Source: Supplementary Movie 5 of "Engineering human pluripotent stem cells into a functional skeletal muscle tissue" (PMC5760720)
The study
The authors derive muscle progenitors from human pluripotent stem cells by switching on Pax7, grow them in a fibrin-based gel as 3D muscle bundles, and test the bundles in culture and after implantation into immunodeficient mice.

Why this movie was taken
It belongs to the hindlimb implantation test. Bundles differentiated for 2 weeks were sutured into the tibialis anterior (TA) muscle of NSG mice. Before bundle formation the human cells received R-GECO, a red calcium sensor (brighter when calcium rises), driven by MHCK7; the host muscle does not carry it. A title card says day 7 post-implantation, ex vivo, 1 Hz electrical stimulation. The excised TA muscle was kept in 37 °C medium, stimulated with 10 ms pulses at 3 V/mm, and filmed on an upright fluorescence microscope (methods: 20 ms and 24 µm resolution). The image is greyscale, one panel, with no clock or scale bar in the frames seen. Playback speed, the stem cell line and whether a 20 Hz part follows are unsure.

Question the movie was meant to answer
Does calcium in the implanted bundle change with electrical stimulation, and if so where and with what timing?

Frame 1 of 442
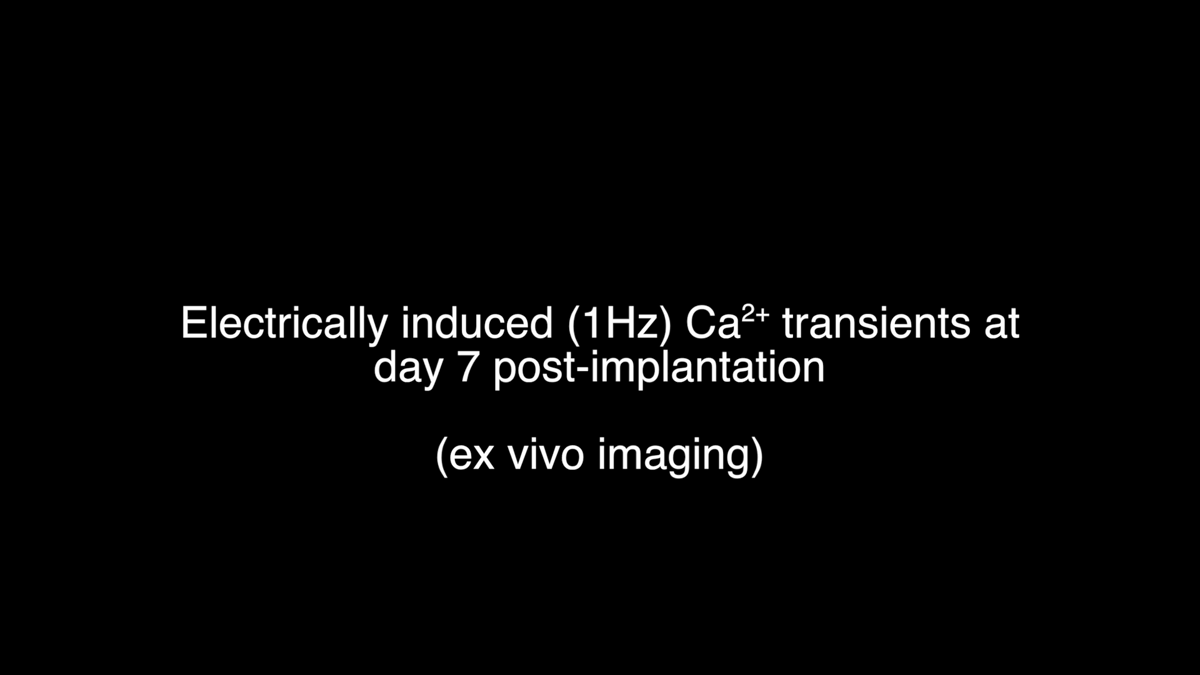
The system is a graft of human muscle lying within a mouse tibialis anterior: myotubes fused from Pax7-induced, stem-cell-derived progenitors, matured in a fibrin bundle for two weeks and then kept in the host for seven days. In skeletal muscle generally, a depolarised membrane moves the voltage sensor Cav1.1, which opens ryanodine receptors in the sarcoplasmic reticulum; calcium floods the cytosol, binds troponin and permits contraction, and SERCA then pumps it back. R-GECO, driven by the muscle-specific MHCK7 promoter, brightens as it binds this calcium, and since only the human cells received it, any signal should come from graft fibres rather than host ones.

The field pulses can depolarise fibres directly, so a response would test survival, excitability and calcium handling, but would not show that mouse nerves have innervated the graft. At 1 Hz, healthy fibres should have time to clear calcium between pulses, giving separate twitch-like transients. Rises that keep time with the pulses would point to evoked release; irregular ones would suggest spontaneous activity, and contraction could also shift the tissue and mimic a brightness change.

This frame is only the title card, naming 1 Hz stimulation, day 7 and ex vivo imaging, so the graft's resting calcium and its response are still unknown.

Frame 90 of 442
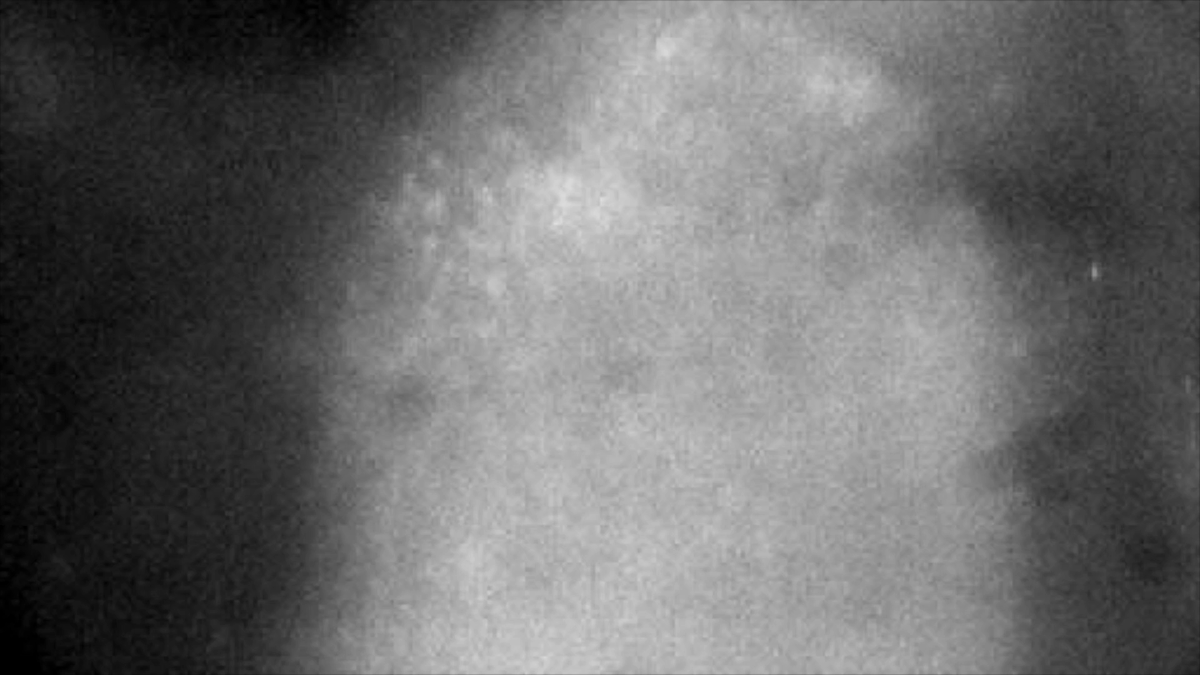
The human graft probably forms the broad R-GECO-bright region here, which would mean that many of its muscle cells survived seven days in the host and still express the sensor. This is the first view of tissue, so it sets a reference rather than showing a change: R-GECO has some fluorescence even at resting calcium, and one frame cannot tell a resting graft from one caught during a transient. The dimmer flanks fit host muscle or medium without sensor, although tissue autofluorescence may add to the signal everywhere.

Brighter patches and fine puncta near one end and side of the graft could mark denser or shallower myotubes, higher sensor expression, or cells with raised calcium; damaged cells or autofluorescent debris are also possible. Individual fibres do not resolve, partly from scatter and the coarse sampling, so alignment cannot be judged. If pulses trigger release, the graft should brighten and dim repeatedly while the flanks change little.

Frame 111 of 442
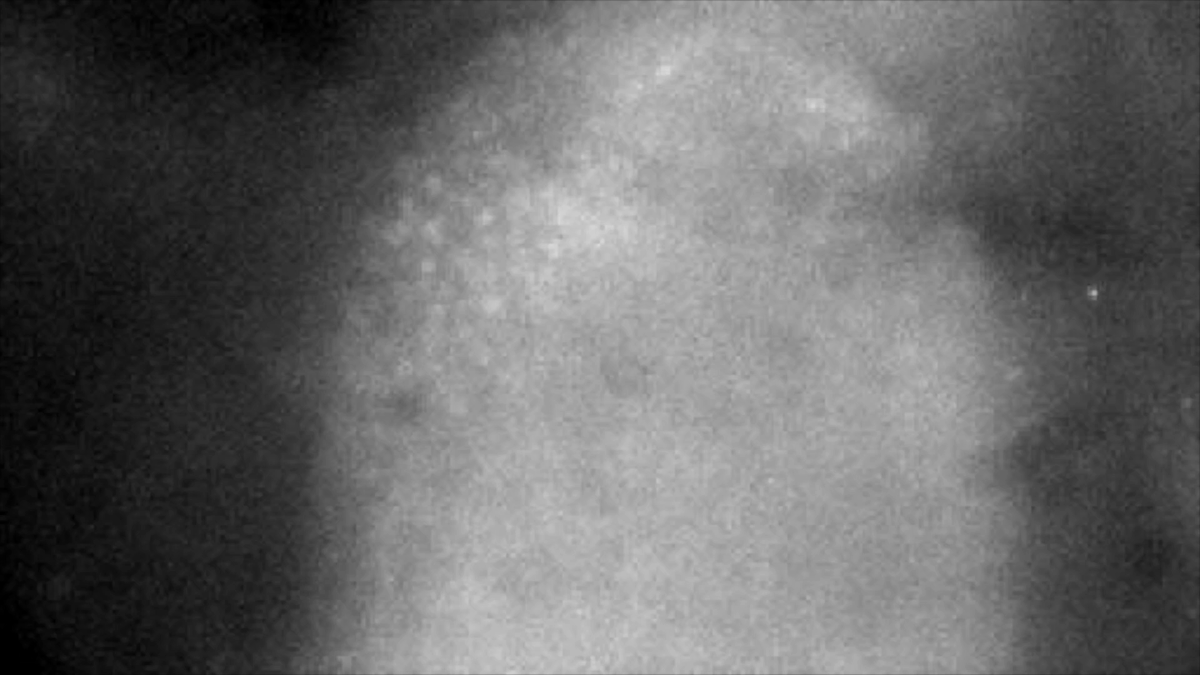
The muscle was probably finishing a twitch at frame 90 and then settled back to rest. The puncta at one end of the graft, and a bright speck outside it, shift quickly in the same direction within about three frames, creep slightly further, then hold still from about frame 104. The graft's edges and the patches farther along it travel nearly as far, so the graft is carried mostly as one block; the faint dark spots that stay put are probably dust in the optics. Frame 90 was therefore a poor resting reference, and motion blur contributed to its lack of detail.

The pulses can excite unlabelled host fibres too, so host contraction may be carrying the graft passively; this movement does not show that human fibres contracted. Graft R-GECO falls by about 3% over the same few frames and then stays level, which fits the last of a calcium transient clearing, although returning tissue may contribute. The now distinct, rounded puncta keep their brightness, favouring steady sensor-rich cells or autofluorescent debris over brief transients.

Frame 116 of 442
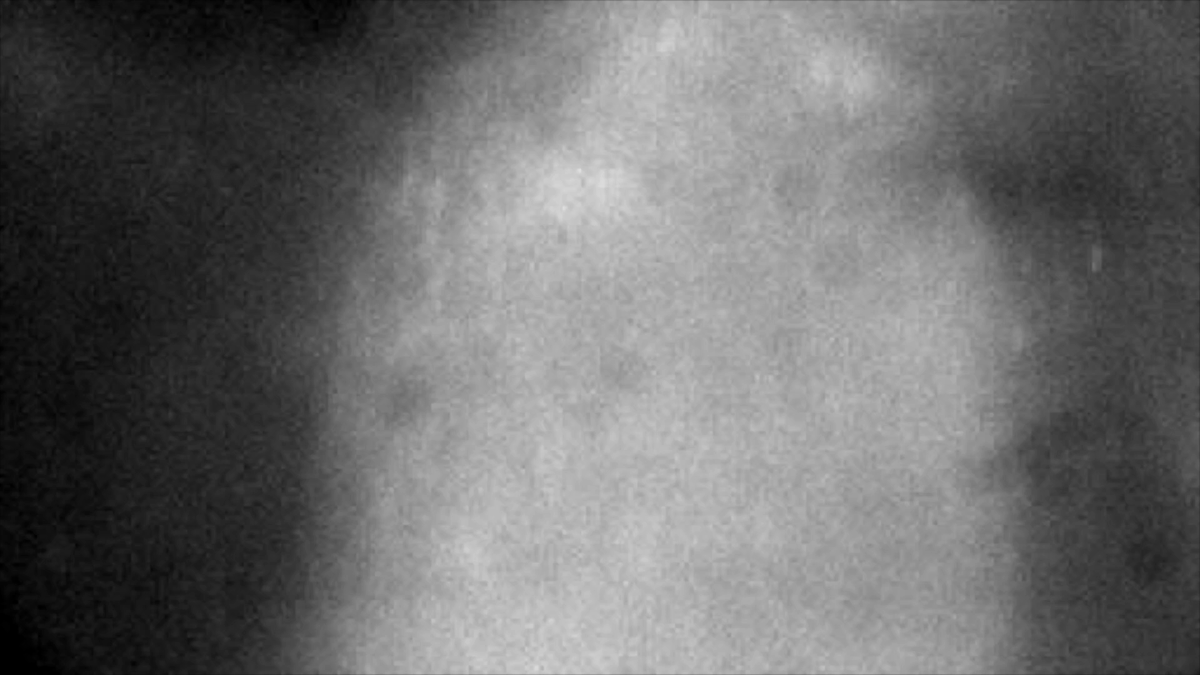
The muscle twitches, and the graft probably releases a pulse of calcium with it. Within one frame the tissue lurches and R-GECO brightens broadly through the graft, while the host-side flanks change much less. Both changes then reverse over the next few frames, a fast rise and slower decay expected of sarcoplasmic reticulum release followed by SERCA reuptake. By the last frame about three quarters of the extra brightness has faded although the puncta and the speck beside the graft are still displaced by about two fifths of their excursion and streaked, so position alone does not readily explain the signal. Still, brighter tissue sliding into view or a focus change may contribute, especially at the end opposite the puncta. Host fibres could still supply the force, and a single event with no pulse marker cannot establish 1 Hz pacing.

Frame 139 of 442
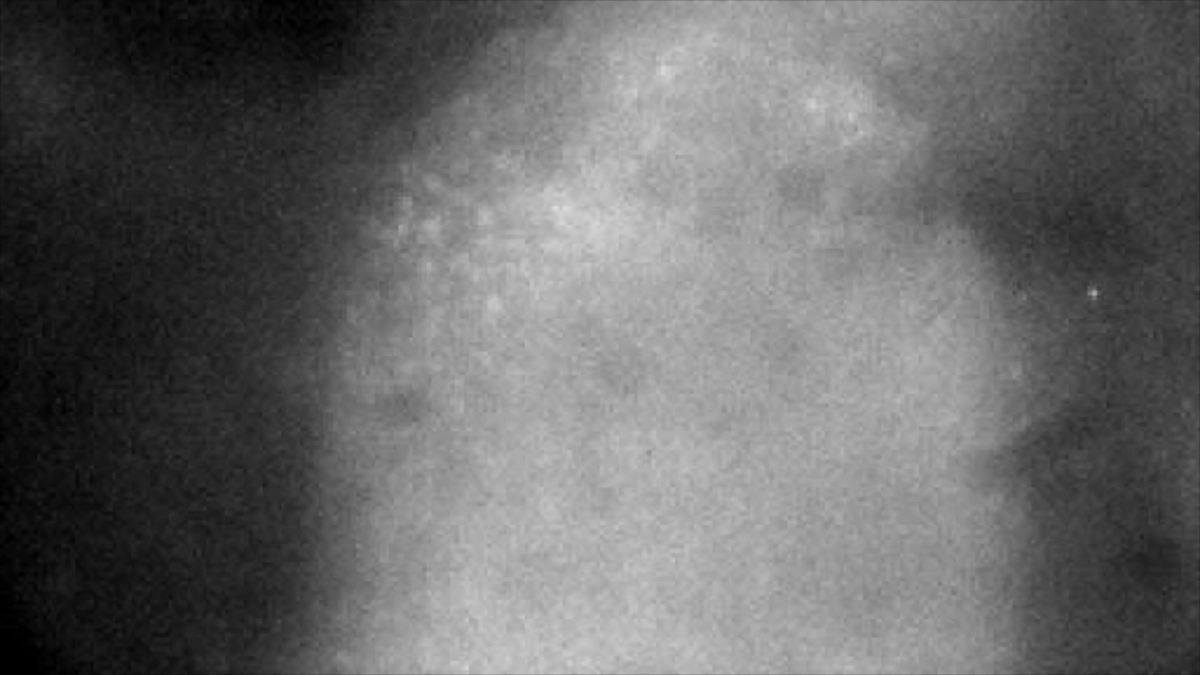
The muscle relaxes from the twitch and the graft falls quiet, with its calcium probably back near baseline. The puncta and the speck beside the graft travel most of the way back within about four frames, creep slightly until around frame 127, then hold still. This fast-then-slow return repeats the one after frame 90, as expected when cross-bridges detach and stretched elastic tissue recoils, and the landmarks regain their earlier arrangement rather than drifting.

The last quarter or so of the R-GECO rise fades by about frame 119, and no new rise follows, so there is no sign of spontaneous release or calcium build-up here. That fits SERCA clearing the cytosol before the next stimulus, although this final fade overlaps the return movement. The puncta regain their sharp outlines once motion stops, so their smearing came from movement rather than calcium.

Two similar relaxations, starting about 26 frames apart, hint at regular pacing. If so, another twitch is due within a few frames, and a matching R-GECO rise would strengthen the case for evoked release.

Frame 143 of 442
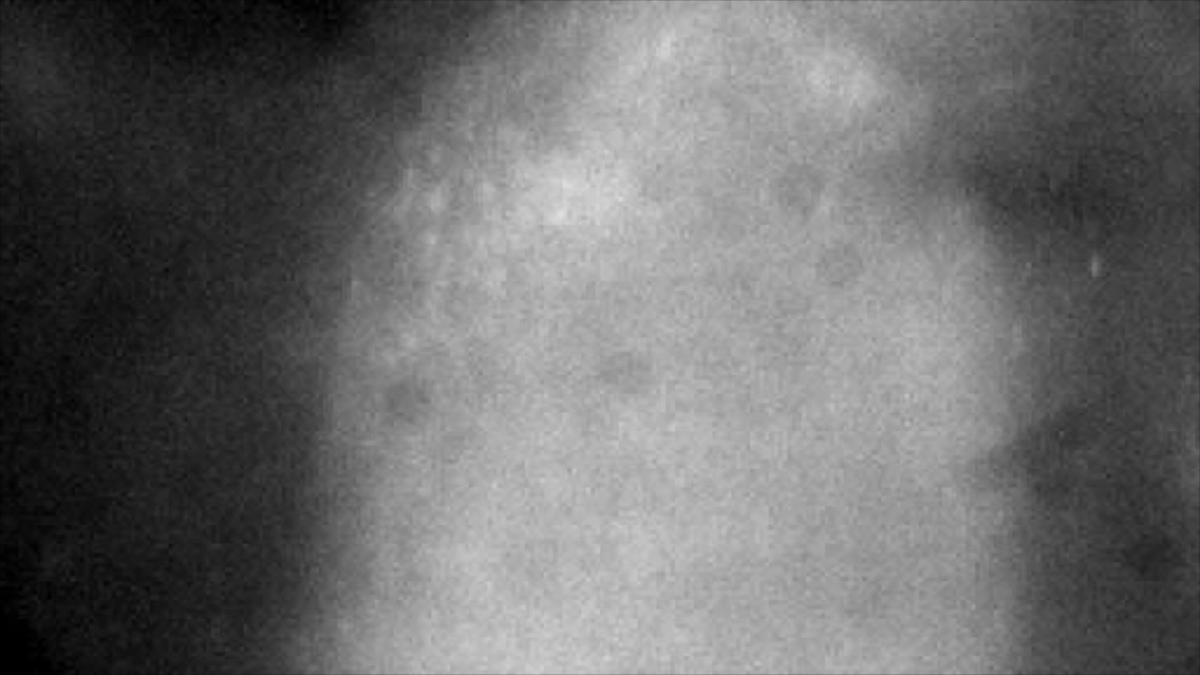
The muscle twitches again on schedule, and the graft very probably releases calcium with it. At frame 140 the tissue jumps and R-GECO brightens through most of the graft, while the dark host-side flank rises only about a quarter as much, perhaps from scattered graft light. This comes about 27 frames after the previous twitch, so the predicted beat is met. Such regularity favours release evoked by the 1 Hz pulses over spontaneous firing, although no pulse marker is visible.

The signal again recovers somewhat ahead of the movement. About 30% of the mid-graft rise is gone by frame 141, when the speck beside the graft has covered only a small part of its way back, and about 60% by frame 142, when the speck is still nearly three quarters displaced. By frame 143 the graft is near baseline, with about a sixth of the rise left, and the speck retains about a quarter of its displacement. That order fits calcium leaving the cytosol, probably through SERCA, before cross-bridges and elastic tissue finish relaxing. It also argues against displacement as the sole cause, though the brightest end may still include tissue sliding into view. Host fibres could still be supplying the force.

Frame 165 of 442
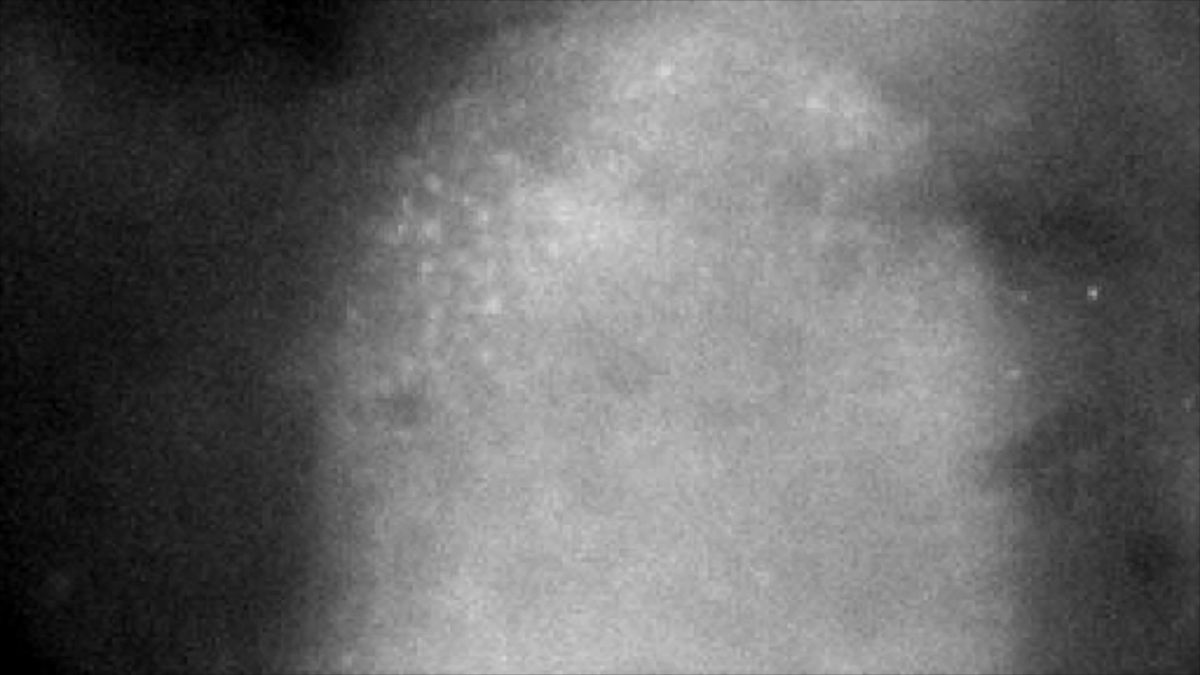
The muscle finishes relaxing and the graft rests, its calcium apparently near baseline for the remainder of the cycle. The speck beside the graft, still streaked and displaced at frame 143, is almost home by 147, creeps slightly further, and holds from about 154. The puncta regain their sharp outlines and earlier arrangement as it does. This third fast-then-slow return fits cross-bridge detachment followed by viscoelastic recoil, with no obvious residual shortening.

Graft R-GECO fades at most slightly after frame 143 and then stays level, so most clearance came before the movement ended. I see no rise between beats, which suggests that reuptake, probably by SERCA, keeps up with this pacing and makes spontaneous firing a weaker explanation. A weak or very local release lasting a frame or two could still go unnoticed. The puncta also stay steady at rest, as expected of fixed sensor-rich cells or debris. With twitches about 27 frames apart, the next is due near frame 167.

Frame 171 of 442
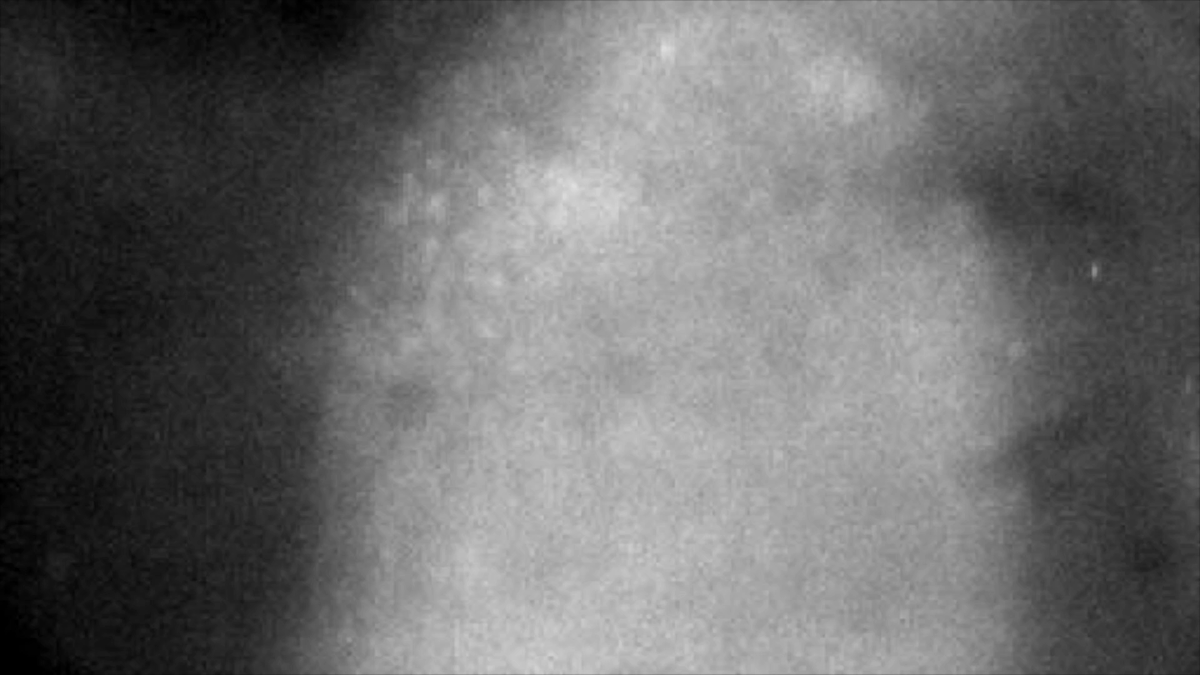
The muscle twitches on schedule again, and the graft very probably releases another pulse of calcium. Movement and brightening both start within frame 166, where the puncta smear and the graft shows about a quarter of its rise; that exposure seems to straddle the onset, so which came first cannot be read. By frame 167 the tissue has been pulled toward the puncta end and R-GECO brightens through most of the graft, while the dark host-side flank rises only about a quarter as much. Onset comes about 26 frames after the last, so three regularly spaced responses now support pulse-evoked release over spontaneous firing.

The peak seems to last through frame 168, but that frame repeats 167, so it is not evidence of prolonged release. The graft has lost about 40% of its rise by 169, when the speck beside it has barely begun returning, and keeps about a quarter of it at 170, with the speck still more than a third displaced. Calcium again falls somewhat before mechanical relaxation ends, consistent with SERCA reuptake. The end opposite the puncta brightens strongly at its spreading edge, though incoming tissue or a focus shift may contribute there. Who generates the force, host or human fibres, remains unresolved.

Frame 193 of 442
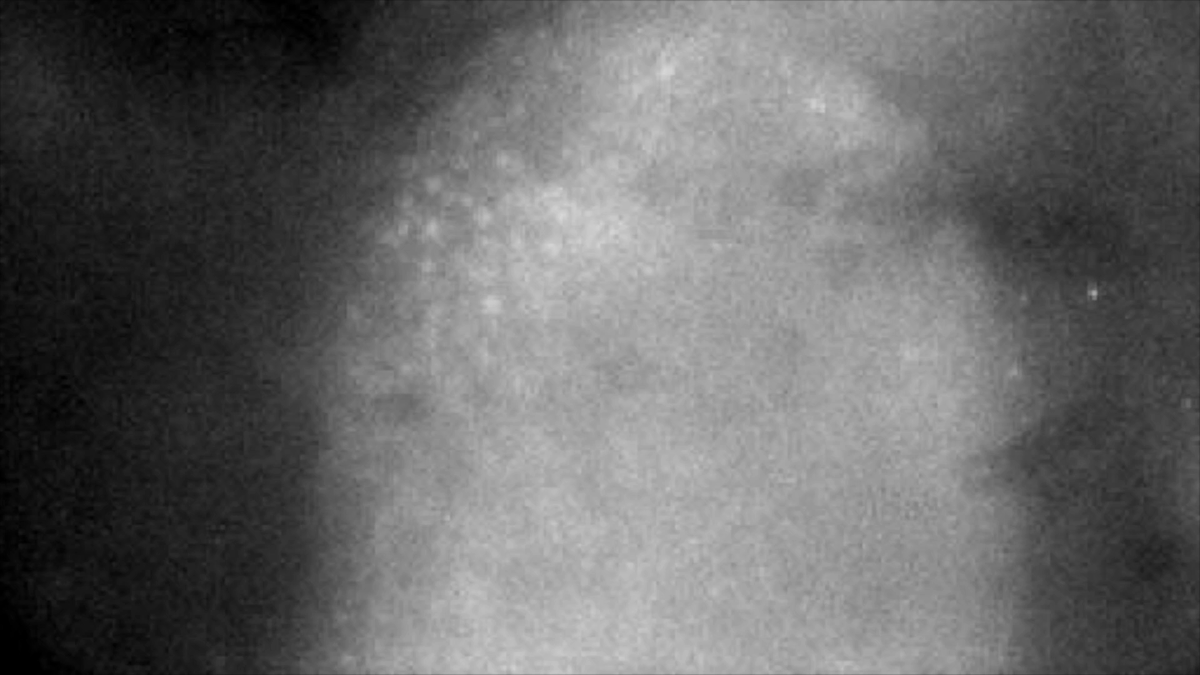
The muscle completes its fourth visible relaxation and the graft rests, with calcium probably near baseline throughout. The speck beside the graft, still streaked and displaced at frame 171, is most of the way home by 175, creeps a little further, and holds from about 182. The puncta sharpen and regain their earlier arrangement on the same schedule. This repeats the quick recoil and slow tail of earlier beats, so the tissue shows no obvious residual shortening or fatigue so far.

Graft R-GECO fades at most slightly after frame 171, broadly along the graft, then stays level. That quiet interval suggests reuptake, probably by SERCA, still keeps pace with stimulation and that calcium is not accumulating from beat to beat. I see no release between twitches, which again favours evoked over spontaneous activity. At frame 193 the landmarks are still at rest; with a spacing of 26–27 frames, the next twitch is due now, so its absence is not yet a missed beat.

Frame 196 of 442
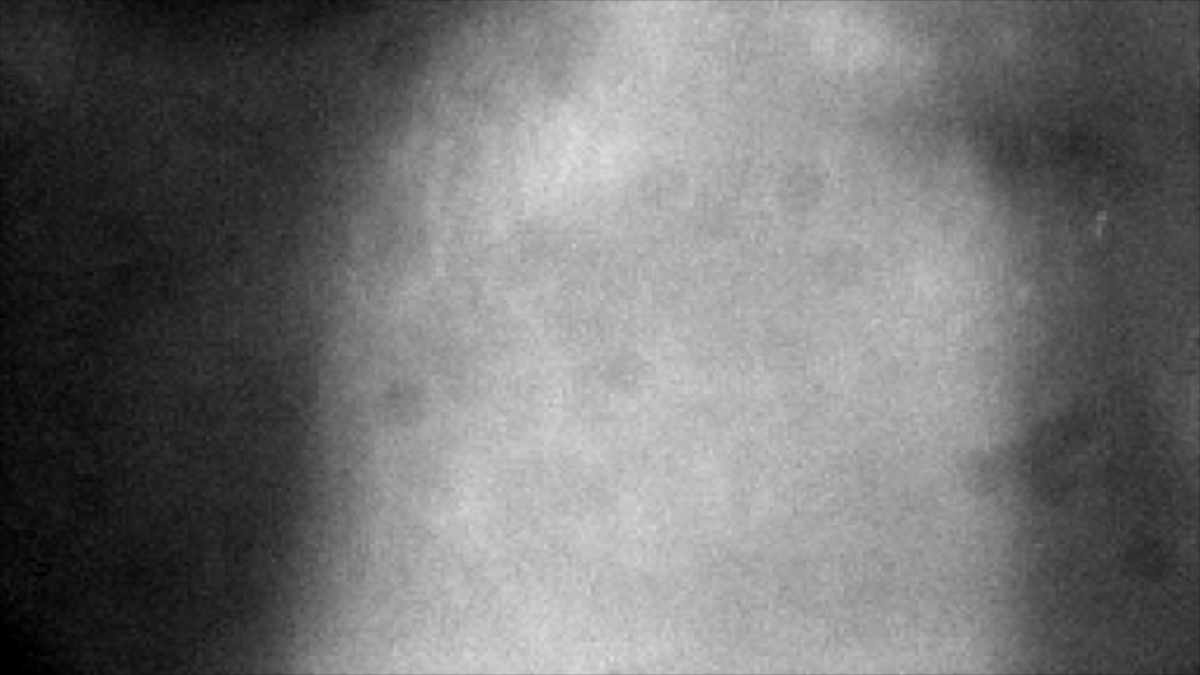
The muscle twitches on time again, and the graft very probably releases another pulse of calcium. In frame 194 the tissue is pulled toward the puncta end, smearing the puncta beyond recognition, and R-GECO brightens broadly while the dark host-side flank rises only about a quarter as much. This brightening comes about 27 frames after the last, so a fourth regularly spaced response strengthens the case for pulse-evoked release.

Through most of the graft R-GECO is slightly brighter still at frame 195, probably because the exposure of 194 included the onset. By 196 it has lost about 40% of its rise, while the speck beside the graft has recovered only about a tenth of its displacement. Calcium therefore again starts to clear, probably through SERCA, well before the tissue relaxes. The peak is similar to earlier beats, giving no sign of depleted stores.

At the end opposite the puncta, the graft also spreads outward against the dark flank. Shortening muscle thickens, but a wider part sliding into view would look the same, so this is where calcium is hardest to separate from motion.

